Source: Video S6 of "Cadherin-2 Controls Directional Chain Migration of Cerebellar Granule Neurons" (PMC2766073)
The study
The authors film granule cells, which arise at the rhombic lip of the cerebellum, in living, anaesthetised zebrafish embryos by confocal time-lapse, and test what the adhesion molecule Cadherin-2 does in their migration. Cell shape is measured from GFP images as a length-to-width ratio.

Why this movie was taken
It is a check of the imaging method in wild-type embryos, with no mutant. The gata1:GFP transgene labels granule cells (green). A heat-shock-inducible, membrane-targeted RFP (red), introduced by DNA injection, marks cell contours in some cells. After a title card there are three panels of the same field: green alone (left), overlay (middle), red alone (right). A compass gives anterior (A, left), posterior (P, right), medial (M, up) and lateral (L, down). RL and the dashed line mark the rhombic lip. White arrows were added by the authors. The clock is in seconds; the last frame reads 1850.29 s. The scale bar length and exact embryo age are not stated.

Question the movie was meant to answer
How do the cell outlines and protrusions seen with GFP compare with those seen with membrane RFP over time?

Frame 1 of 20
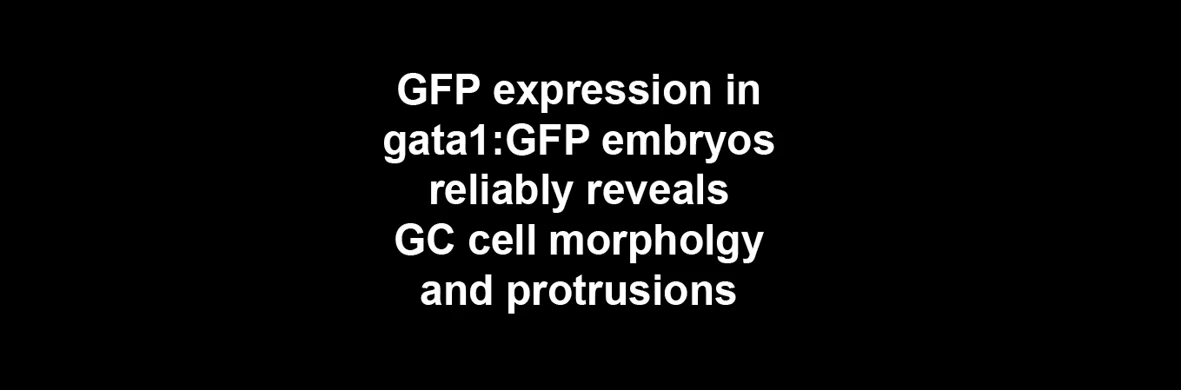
Granule cells are the small excitatory neurons of the cerebellum, born from progenitors in the rhombic lip, the strip of neuroepithelium along the edge of the hindbrain roof. In zebrafish, newborn granule cells are known to leave the lip and travel through the cerebellar plate, extending protrusions that explore the surroundings while the cell body and nucleus follow. Adhesion has to be balanced here: Cadherin-2 binds neighbouring cells together and couples those contacts to actin, yet the contacts must also be remodelled for a cell to advance. Elongation and protrusion direction are therefore useful readouts of how a cell is moving.

This wild-type control asks whether gata1:GFP reports those shapes faithfully. GFP presumably fills the cytoplasm, so a fine filopodium, holding little cytoplasm, could be too dim to see. Membrane-targeted RFP should follow the surface of such a process better. Because injected DNA is inherited mosaically, only some cells should carry RFP, which helps separate one outline from its packed neighbours; heat shock could also switch it on in cells that are not granule cells.

No cells are visible yet. The title card gives the authors' conclusion, that GFP reliably reveals morphology and protrusions, which the coming frames must support.

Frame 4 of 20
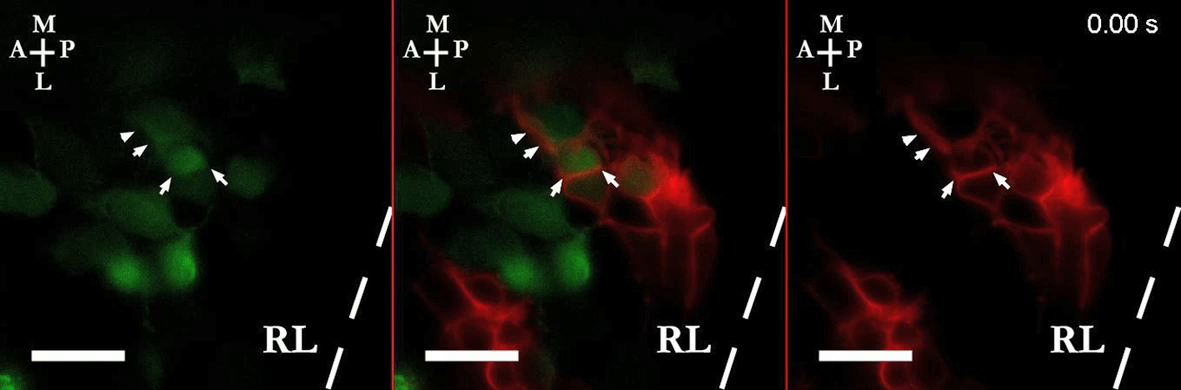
The wild-type granule cells start the recording as a cluster anterior to the rhombic lip, most of them rounded or oval, so at this instant few are strongly elongated. Their GFP fills the cell bodies but varies several-fold between cells, probably from differences in reporter level or in depth relative to the optical section.

RFP is mosaic, as expected, and outlines two groups. Several RFP-positive cells toward the lip have little or no GFP, including long, narrow ones that may be neuroepithelial progenitors; heat shock evidently labels more than the gata1:GFP population.

In the arrowed cell, the GFP edge meets a sharp RFP line between the two lateral corners, so both labels place that border alike. The RFP there could come from either apposed membrane. RFP also follows a thin strand running anteromedially, where GFP is faint: perhaps a protrusion, perhaps a neighbour's edge. With one time point, no movement can be judged yet.

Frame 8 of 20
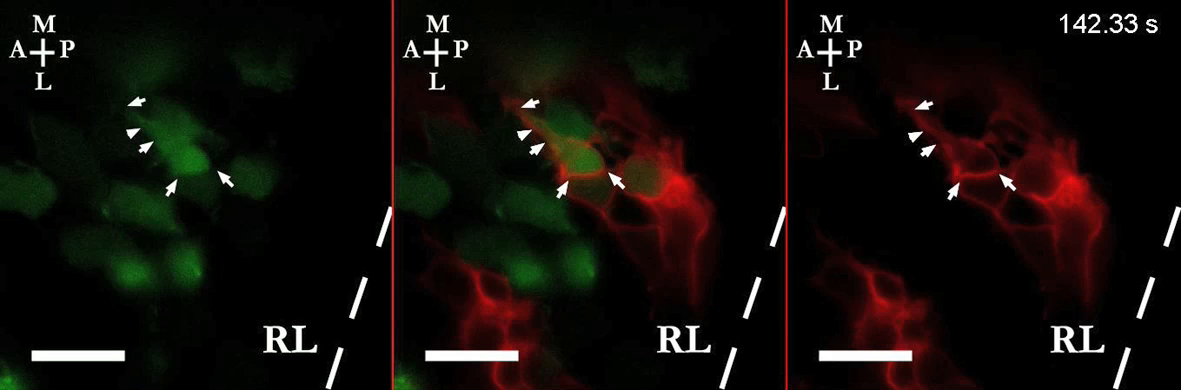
The arrowed granule cell now reads as one polarised cell, with a broad soma tapering into an anteromedial process that points away from the rhombic lip. At 0 s GFP was faint along the RFP strand; by 142 s GFP runs continuously from the soma into its base and thins toward the newly arrowed tip, where RFP is clearer. This favours a protrusion of this cell over a neighbour's edge, and suits the method check: GFP shows the process and its direction, but its thin end less well.

Most of the strand was already there in RFP, so growth was at most slight. Cytoplasm may have moved into the process, as actin-driven protrusions can widen within minutes. However, the lateral granule cells dimmed and RFP outlines changed elsewhere, so a small focus shift could also have brought more of it into the section.

The soma barely moved and its lateral border stayed in place in both labels, so there is no clear advance of the cell body yet.

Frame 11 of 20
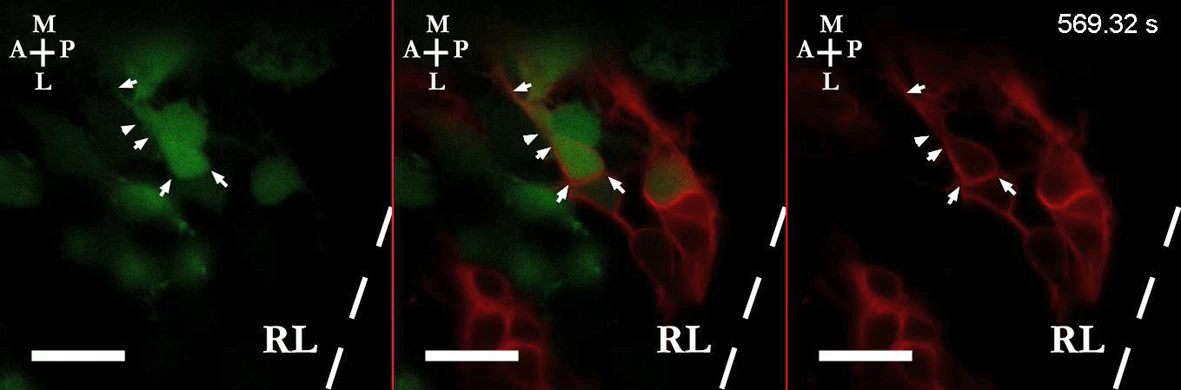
The arrowed granule cell holds its soma almost in place while its leading process reaches farther anteromedially, so protrusion is outpacing movement of the cell body. The marked tip changes little until 285 s, advances most by 427 s, then holds or draws back slightly. Such stepwise extension would fit actin pushing the tip while microtubules and cytoplasm fill the shaft behind it; neither is labelled here. The lateral border stays in place, probably held by neighbour contacts. Dimming of the lateral granule cells and altered RFP outlines near the lip suggest continuing focus or tissue drift, so some of the added length may have come into the section.

GFP now fills the shaft and, with RFP, shows the same axis, but its far end meets diffuse GFP from a medial cell, leaving RFP to trace the tip. GFP also nearly merges the soma with its GFP-positive, apparently RFP-negative medial neighbour; RFP separates them. Direction is therefore reliable, whereas a GFP length-to-width ratio could be wrong where cells touch.

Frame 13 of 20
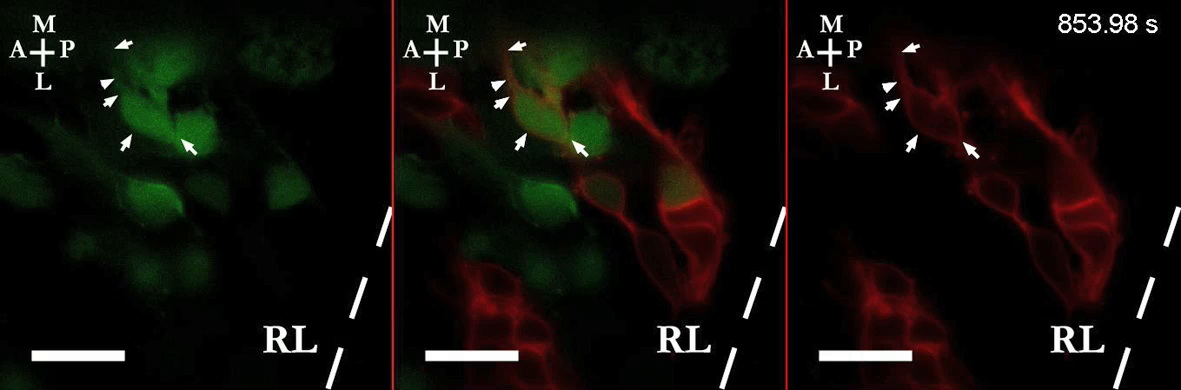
The arrowed granule cell now brings its soma forward in a burst: it advances anteromedially by about 0.5 scale bar by 712 s and 0.2 more by 854 s, while the process tip gains about 0.4. The exposed process shortens by about a third as the soma moves into it, and the soma stretches, its length-to-width ratio rising from about 1.5 to 2. In cultured granule cells, actomyosin-driven tension along the leading process is thought to pull the soma (PMC7490296); that is probable here but unlabelled. Cells near the rhombic lip shift slightly the opposite way, so tissue drift cannot explain the advance.

The rear, fixed until now, has let go. At 569 s it abutted its RFP-positive lateral neighbour; by 854 s a gap separates them, containing faint RFP specks, possibly membrane remnants. The cell also slides past its GFP-positive neighbour, once medial and now posterior, which itself shifts posterolaterally by about 0.2 bar; they still touch at one corner. Contacts are thus remodelled selectively, though Cadherin-2 is not seen.

Along the arrowed process GFP falls to about a third of its soma level while RFP stays strong. A second, more medial strand could be a branch, but probably is the tapered rear of a blurred medial cell, with which its GFP is continuous. Near the lip, a second double-labelled cell carries a thin anteromedial process that both labels show.

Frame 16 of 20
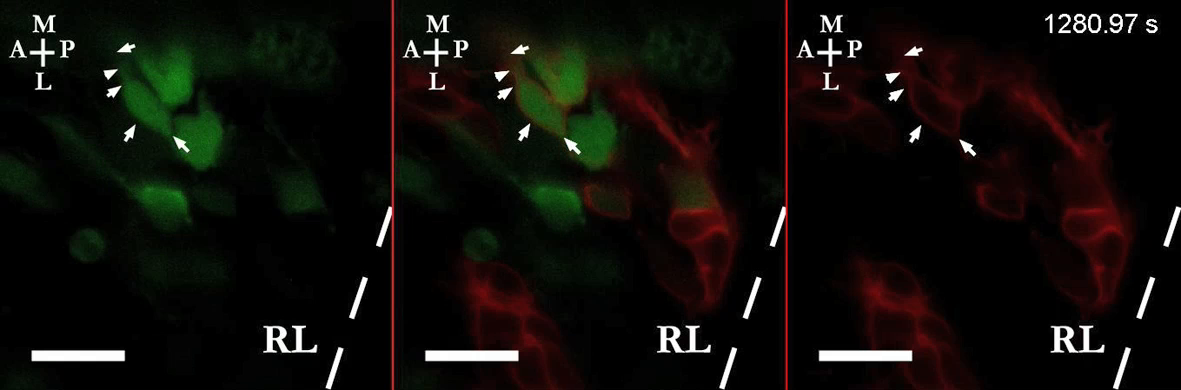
The arrowed granule cell slows to a creep after its burst: its soma moves medially by only about 0.1 scale bar between 854 and 1281 s, while cells near the lip drift the other way. Its rear lets go in stages. By 996 s it stretches into a posterolateral taper along the posterior neighbour; by 1139 s the soma's rear has drawn in, yet a thin RFP strand still runs back along that neighbour, and by 1281 s it has largely gone. Probably this is the last attached membrane releasing, although it could belong to the neighbour. The leading tip gains little and ends slightly withdrawn, and the soma stays slim, about twice as long as wide.

The posterior neighbour, round at 854 s, shows fine GFP-filled projections and by 1281 s a blunt medial one. The lateral granule cell also shows a long anteromedial process in GFP alone, so GFP can reveal thin protrusions.

The medial cell comes into sharper focus with its own RFP outline, its tapered rear lying against the arrowed cell's flank. The lateral neighbour's RFP stalk toward the lip disappears while RFP outlines at the lip dim only modestly, so it either retracted or left the section. GFP merges the arrowed cell with its posterior neighbour at 996 and 1139 s, where RFP still divides them; at 1281 s both labels agree on the spindle, and RFP follows the thin tip better.

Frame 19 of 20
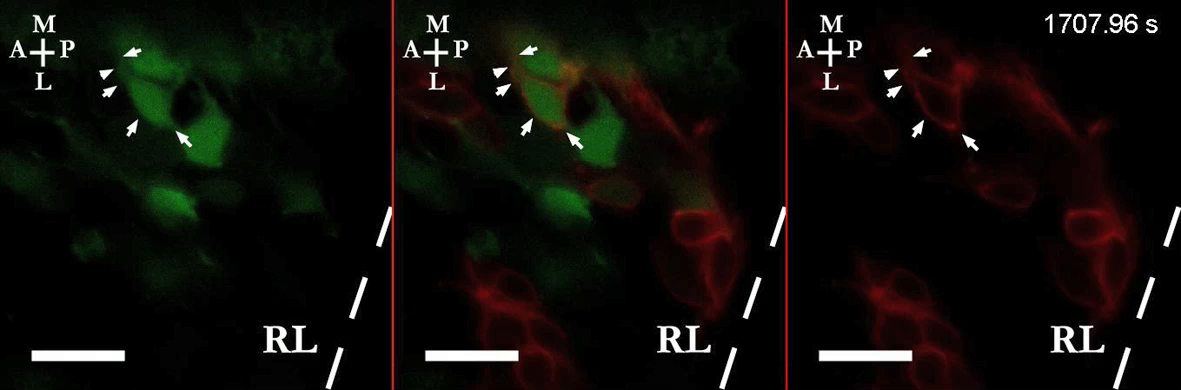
The arrowed granule cell's soma creeps medially by less than a tenth of a scale bar until 1566 s and then stops, while its medial neighbour appears to take a step. Between 1281 and 1566 s the medial cell draws its rear off the arrowed cell's flank and away from the posterior neighbour, moving anteromedially by about a quarter of a scale bar, mostly by 1423 s. GFP-filled strands trail behind it and RFP is brightest at this rear, perhaps membrane bunching as the last contacts peel off. The cell had only just come into focus, so part of this change could be a different level entering the section.

The arrowed soma broadens from spindle to rhomboid, perhaps because the neighbour no longer presses on its flank. The change is small: within its RFP outline the length-to-width ratio goes from about 2.1 to between 1.8 and 1.9, so the cell stays clearly elongated while hardly advancing. The marked tip reaches forward at 1423 s, then draws back.

The posterior neighbour's short medial projections come and go until a longer tapered one appears at 1708 s, bordering a round dark area, either a gap or an unlabelled cell. GFP shows it clearly without RFP. For the arrowed and medial cells, both labels now place the shared border alike, but RFP still defines the thin leading process better.

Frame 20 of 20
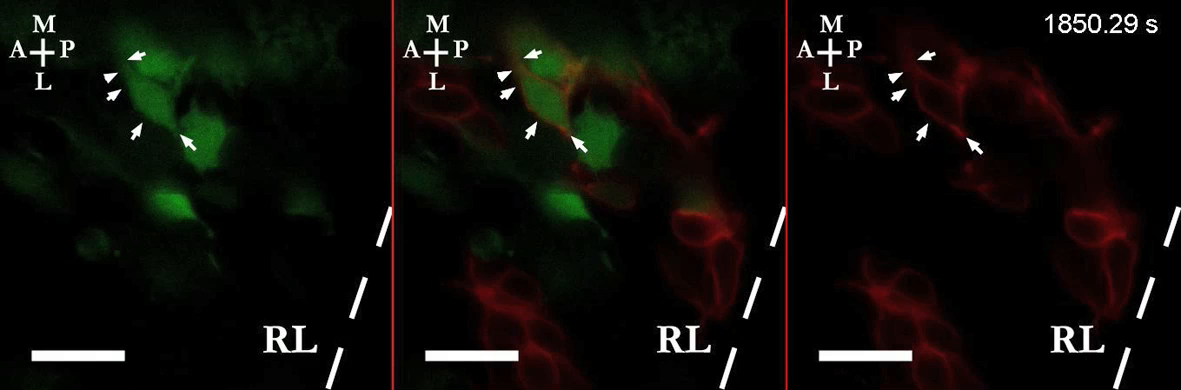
The posterior granule cell trades its long medial projection for a broader front: by 1850 s the projection is shorter and finer, while GFP-filled cytoplasm bulges anteromedially into part of the dark area and against the arrowed cell. Its soma shifts only slightly, so this is mainly reshaping. Local actin remodelling could do this, although focus may contribute.

The arrowed cell's rear draws out again into a short posterolateral taper beside that neighbour, without a soma step; both labels trace it. The soma itself keeps a length-to-width ratio near 1.9, so the change is a local tail rather than renewed elongation of the whole cell.

The lateral GFP-positive cell, which has shown a short taper toward the lip on and off since early in the recording, now shows it continued as a thin, beaded process, probably a trailing process opposite its long anteromedial one. Faint fragments at 1708 s suggest much of it came into focus rather than grew. Nearby, the RFP-outlined cell narrows toward a brighter anteromedial end, a possible protrusion.

Overall, GFP reports soma shape, polarity and many protrusions, while RFP better resolves touching borders and the arrowed cell's thin leading process.

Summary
Granule cells here advance by extending a process, then moving the soma and remodelling neighbour contacts. At 0 s the arrowed cell lay in a cluster anterior to the rhombic lip. By 142 s GFP and membrane RFP showed a soma tapering into an anteromedial process. Until about 569 s the process reached forward, mostly by 427 s, while the soma and rear stayed in place. Between 569 and 854 s the rear separated from its lateral neighbour and the soma advanced by about 0.7 scale bar, 0.5 of it by 712 s, stretching from a length-to-width ratio of about 1.5 to 2. It then crept medially by about 0.2 bar until 1566 s, its rear releasing in stages by 1281 s, and stopped. Meanwhile the medial cell appeared to advance between 1281 and 1566 s, and the posterior cell repeatedly changed its projections. Over the recording, cells near the lip shifted gradually posterolaterally, opposite to the arrowed cell, so drift did not carry it. Actomyosin, microtubules and Cadherin-2 probably drive and tune this cycle, but none is labelled. Focus changes limit claims about growth of thin processes.

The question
The movie answers this partly. In the arrowed cell, GFP and membrane RFP agree on polarity and the main shape changes: taper at 142 s (frame 8), soma advance at 854 s (frame 13), spindle at 1281 s (frame 16) and rear taper at 1850 s (frame 20). GFP also shows thin protrusions, on cells with little RFP and on a second double-labelled cell near the lip. It does less well at the arrowed cell's leading tip, where it falls to about a third of its soma level or less while RFP stays strong, and where GFP-positive cells touch. At 854 to 1139 s (frames 13 to 15) a simple GFP intensity outline fuses the arrowed cell with its neighbours and gives a length-to-width ratio anywhere from about 1.5 to above 3, whereas the RFP border generally gives 1.8 to 2. The title's "reliably" therefore suits polarity, larger protrusions and the shape of separated cells. Few cells carry both labels, one is followed closely, and the movie itself reports no measurements. RFP also fades through the recording, probably by bleaching.

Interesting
1. Touching granule cells seem to step at different times: the arrowed cell mainly between 569 and 712 s, its medial neighbour after 1281 s. One cell's release might permit the next step, or each might cycle independently. I am confident of the first step, less of the second, since that cell had just come into focus, and not of coupling. Volumetric tracking of many pairs, then laser ablation of one partner, would test this.

2. Elongation rises with the soma burst and then outlasts it: the ratio climbs from about 1.5 to 2 by 854 s and stays near 1.8 to 2.1 while the soma slows and stops. Length-to-width ratio may therefore report polarity or recent movement rather than current speed. I am moderately sure, since cell rotation or focus could contribute. Three-dimensional shape tracking aligned to soma steps would test it.

3. Faint RFP specks lie in the gap behind the arrowed cell at 854 s, and a thin RFP strand trails from its rear until 1139 s. They could be membrane left as adhesions break, retraction fibres or neighbour membrane. Confidence is low. Fast volumetric imaging of membrane with tagged Cadherin-2, labelling single cells, would show their origin.

